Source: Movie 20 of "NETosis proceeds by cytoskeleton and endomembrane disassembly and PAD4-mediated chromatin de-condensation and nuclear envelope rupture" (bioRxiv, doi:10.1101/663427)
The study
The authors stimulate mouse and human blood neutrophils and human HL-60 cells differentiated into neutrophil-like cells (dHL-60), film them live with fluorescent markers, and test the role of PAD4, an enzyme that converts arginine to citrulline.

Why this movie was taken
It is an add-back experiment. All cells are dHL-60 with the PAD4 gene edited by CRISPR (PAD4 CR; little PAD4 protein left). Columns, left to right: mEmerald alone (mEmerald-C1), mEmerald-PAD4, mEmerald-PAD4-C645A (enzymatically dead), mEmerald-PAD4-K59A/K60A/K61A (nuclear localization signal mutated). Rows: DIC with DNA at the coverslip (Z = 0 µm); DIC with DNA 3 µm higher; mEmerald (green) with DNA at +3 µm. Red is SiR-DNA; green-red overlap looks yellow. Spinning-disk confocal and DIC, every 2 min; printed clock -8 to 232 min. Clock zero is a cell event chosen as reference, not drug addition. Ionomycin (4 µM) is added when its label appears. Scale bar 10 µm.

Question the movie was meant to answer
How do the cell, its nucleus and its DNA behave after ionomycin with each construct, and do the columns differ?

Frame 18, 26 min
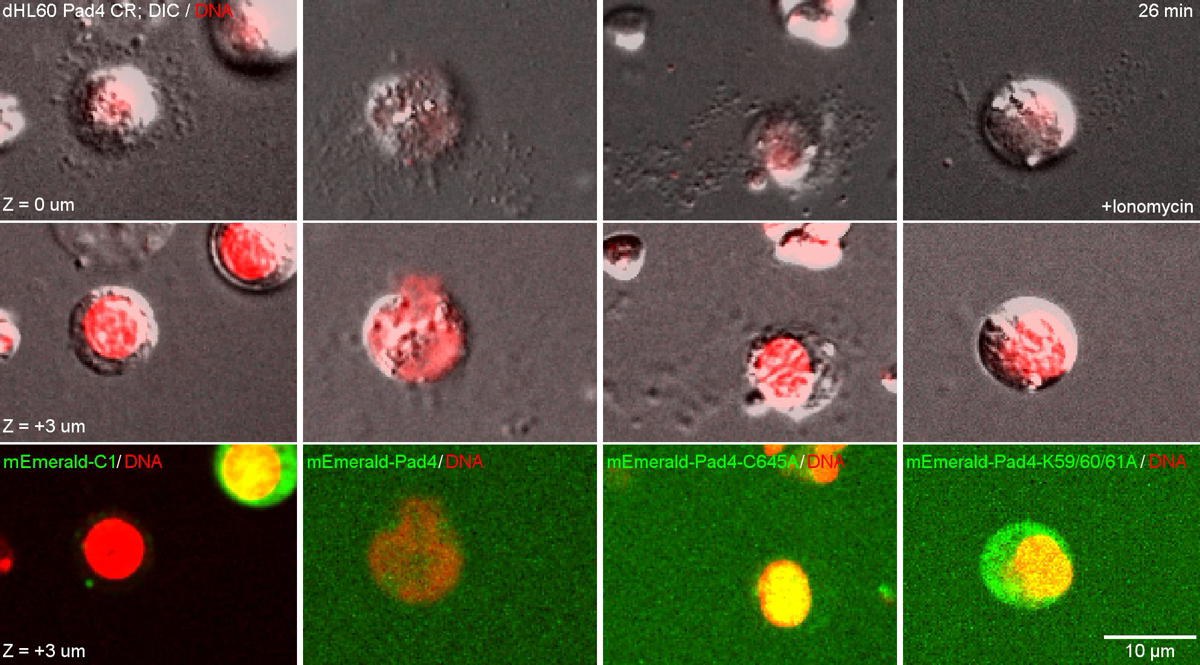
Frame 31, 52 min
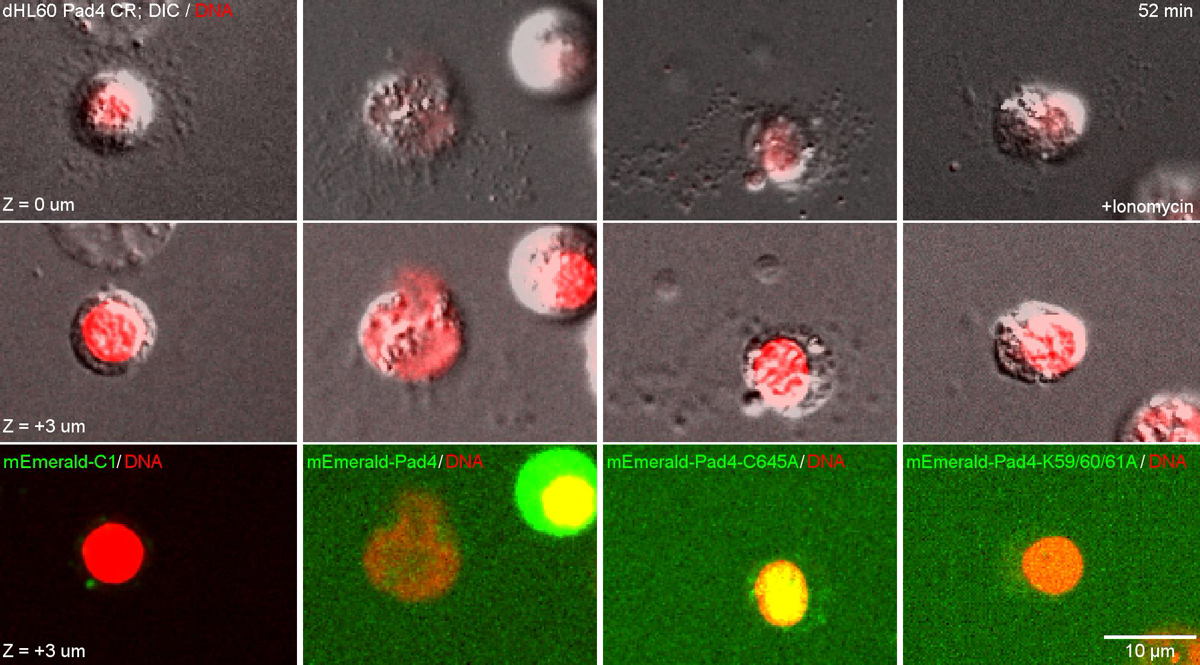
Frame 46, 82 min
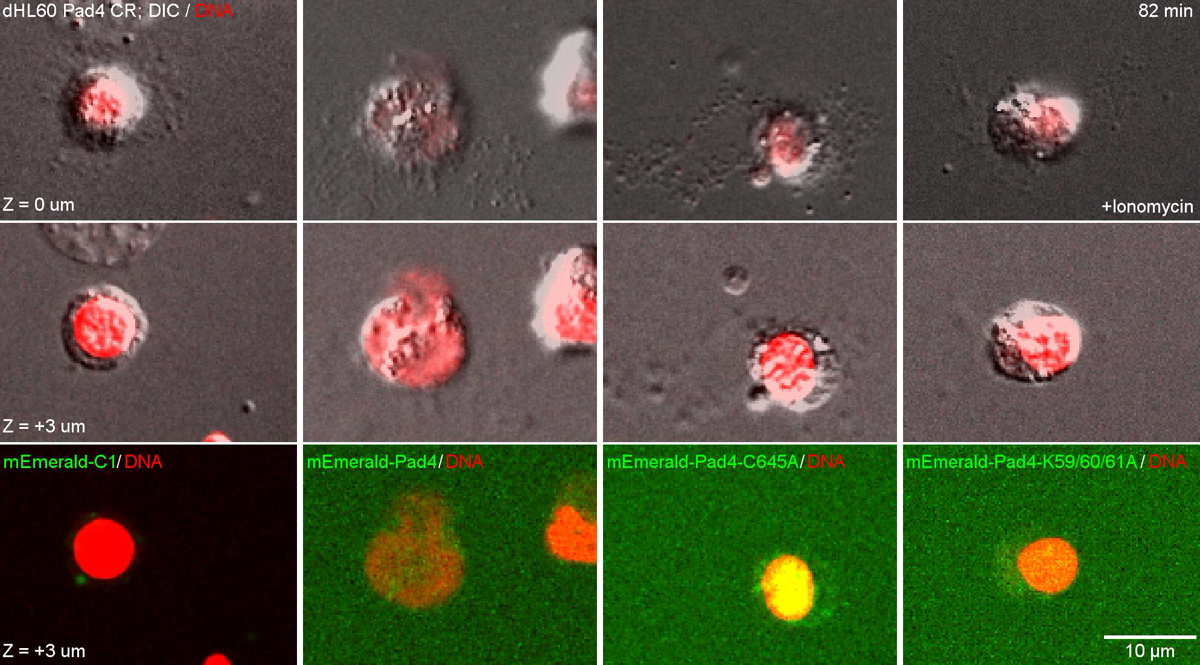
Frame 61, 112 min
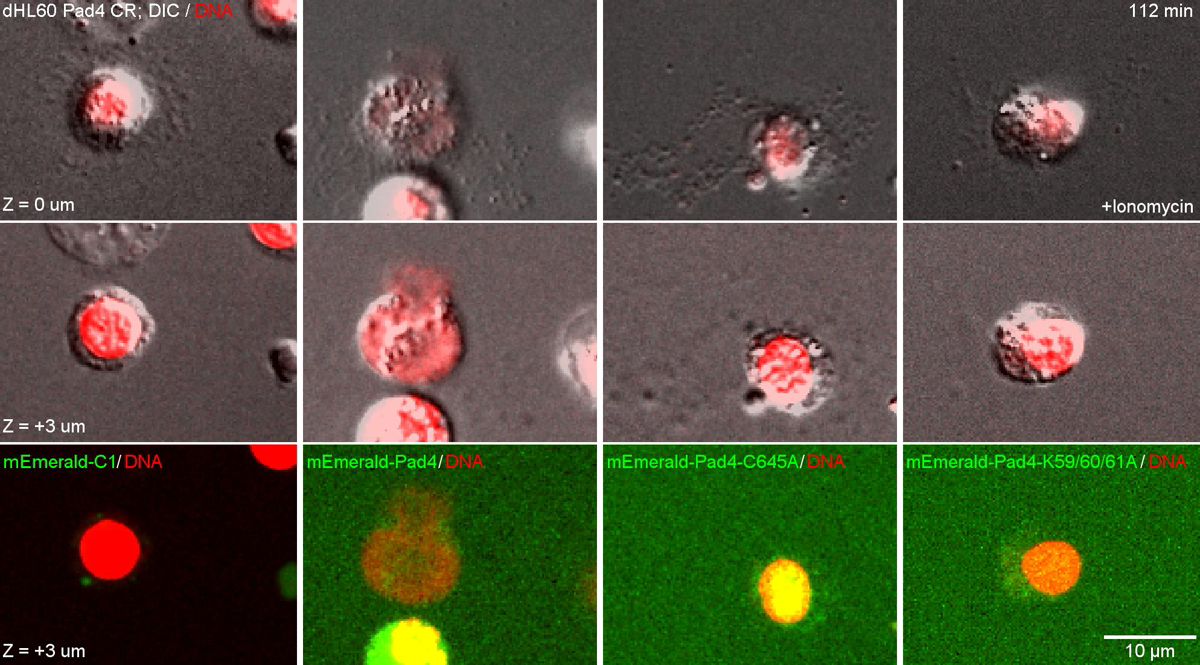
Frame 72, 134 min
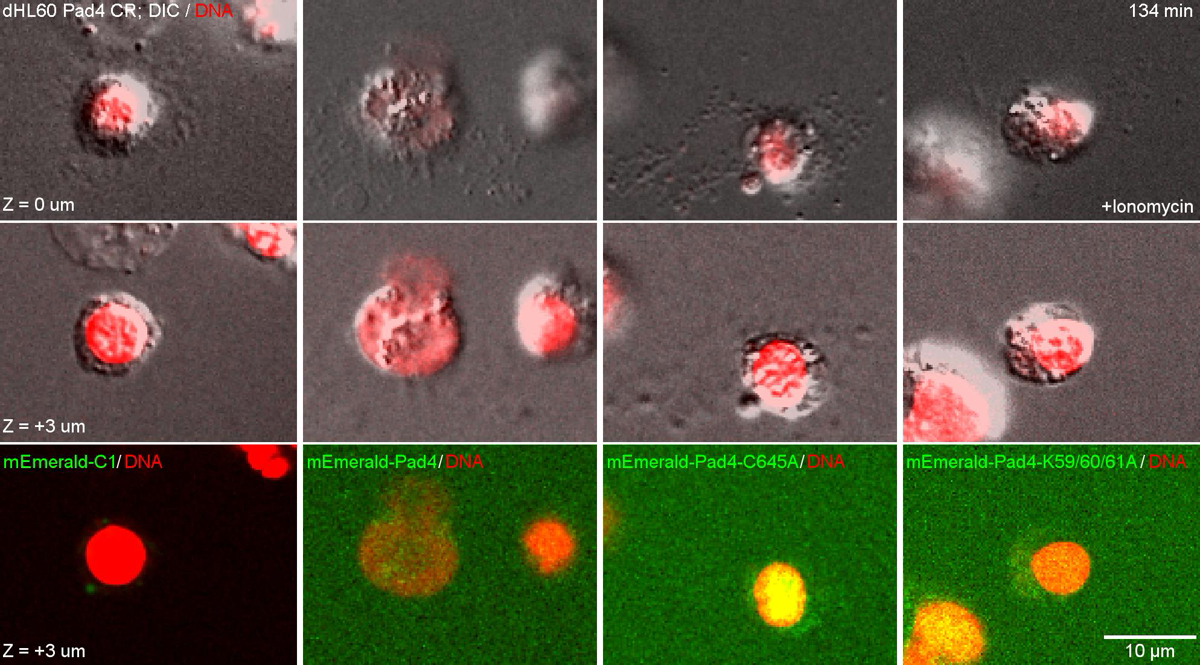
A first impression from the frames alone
Catalytically dead PAD4 stays in the compact nucleus for over three hours after lysis, while wild-type and NLS-mutant signals mostly vanish. Seen: after the C645A cell loses its smooth outline (22-24 min), mEmerald-C645A stays bright over the DNA to 232 min. Wild-type PAD4 drops near background by 22 min and the NLS mutant by 30 min. Established: the tag alone is small enough to pass nuclear pores, but tagged PAD4 is much larger. Inference: either the envelope stays closed to large proteins, or inactive PAD4 binds chromatin stably, perhaps as a substrate trap released only by catalysis or autocitrullination. The NLS mutant's loss does not separate these, because it may never have been abundant in the nucleus.

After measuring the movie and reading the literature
Inactive PAD4 stays in one dead cell's nucleus
In the single followed cell carrying an enzymatically dead PAD4, most of the protein stayed over the DNA for more than three hours after the cell broke open, while in one cell each the working enzyme and a localization mutant mostly drained away within minutes; the cause was not tested.

Not tested, and not testable in these movies: protein mobility, envelope integrity and expression level. There is one followed cell per construct.

When a neutrophil-like cell is driven toward NETosis its plasma membrane gives way and soluble protein pours out. In these cells wild-type PAD4 leaves between 20 and 22 min and the NLS mutant between 28 and 32 min, but enzymatically dead C645A hardly changes at its own lysis (22-24 min) and is still over the DNA at 232 min.

Because the display is clipped, I measured the dimmer nuclear rim. Across lysis it keeps 84% in C645A, 20% in the NLS mutant and at most 6% in wild type, which is also diluted by swelling. The C645A rim had already dropped from 129 to 95 before lysis and fades afterwards to about half. Corrected for swelling, wild-type and NLS remnants are similar and C645A at least four-fold higher, if gain and expression are alike. Bleed-through is excluded: 15 of 20 bystander nuclei sightings in that column are dim in green.

Two facts weigh against a sealed envelope. C645A appears in the cytosol at 18-22 min, and this pool is lost at 24 min while the nuclear pool stays, although rounding may add to the rise. And the NLS mutant, contrary to the first reader's doubt, was as strong in the nucleus as in the cytosol, yet left a compact nucleus. In Movie 18, one cell, wild-type PAD4 leaves a spotted 19% residue from a nucleus that swells little, after soluble NLS-mCherry is gone (plotted in Figure 6E). So an immobile pool exists; the simplest reading is that it is larger for C645A.

Measurements against this reading: slow fading with a rising halo fits slow leakage; the green is interior rather than following the DNA; a granular wild-type bystander kept G 78 at 86 min; of 20 C645A-column bystander sightings 4 are bright (perhaps 3 cells), one is intermediate, and the 15 dim ones may include cells that lost the protein. The NLS mutation may itself remove a chromatin contact. Overexpression, aggregation and a tighter envelope remain open.

Figure 7E shows this retained green; text and plots never mention it. PAD4 both NET-bound and free is known (PMC4832324). I found no report of inactive PAD4 being held back, but the published version could not be opened. Deciding test: inhibited wild-type PAD4 beside a large inert nuclear protein, with FRAP after lysis in many cells.

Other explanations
1. Envelope/lamina still holding a >=100 kDa protein in this cell (30%). For: compact nucleus, no DNA release, slow decline with rising halo; the paper says PAD4-deficient cells largely fail to rupture the nucleus. Against: C645A in the cytosol before lysis (may be partly rounding); NLS mutant leaves a compact nucleus (1 cell); the paper finds NLS-mCherry and PAD4 leak before rupture. Not excluded; no envelope marker with C645A.

2. Overexpression, aggregation or misfolding (15%). For: clipped signal; C645S was expressed above WT in another system (PMC4117755). Against: no clumps seen before lysis.

3. Compact against swollen chromatin, independent of the active site (a form of the best reading). For: WT swells 2.3-fold; the 86 min WT bystander. Against: Movie 18 WT (1 cell) and NLS mutant (1 cell) lose about 80% with little or no swelling.

4. Incomplete lysis (about 5%): cytosolic residue 11-20, but the NLS remnant keeps 18-33.

5. Display or bleed-through artefact (<5%): dim red nuclei in the same column.

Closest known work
Nearest: 10.1101/663427 (opened), Fig 6E: a residue of WT PAD4 in one lysed cell. New here: that C645A's remnant is at least four-fold stronger than WT or NLS mutant in one cell each, which its Fig 7E shows but does not remark on. Published form PMC7132277 could not be opened, so it may say more.
PMC4832324 (opened): PAD4 both NET-attached and free after NETosis; same two pools, active enzyme, no mutant, not live.
PMC3463874 (opened, passages): C645S does not decondense chromatin in U2OS; no retention result in those passages.
PMC4117755 (opened, passages): C645S expressed above WT; supports a rival.
PMC10169855 (opened, passages): autocitrullination; its references list Slack 2011, 'Autodeimination of PAD4 alters protein-protein interactions but not activity' (title only).
PMC3120853 (abstract only): PAD4 is a homodimer.

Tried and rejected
Retained fraction from interior means: pre-lysis pixels clipped. Censored-Gaussian core estimate for C645A (170-200 before and after): unreliable with mostly >80% clipped pixels. Bystanders as a real n: unknown lysis time and transfection; WT bright nuclei at 192-194 min look unlysed in DIC. My first draft counted three bright C645A bystander sightings; the list gives 4 of 20. Nine searches found no report of inactive PAD4 retained after lysis; titles and abstracts only.

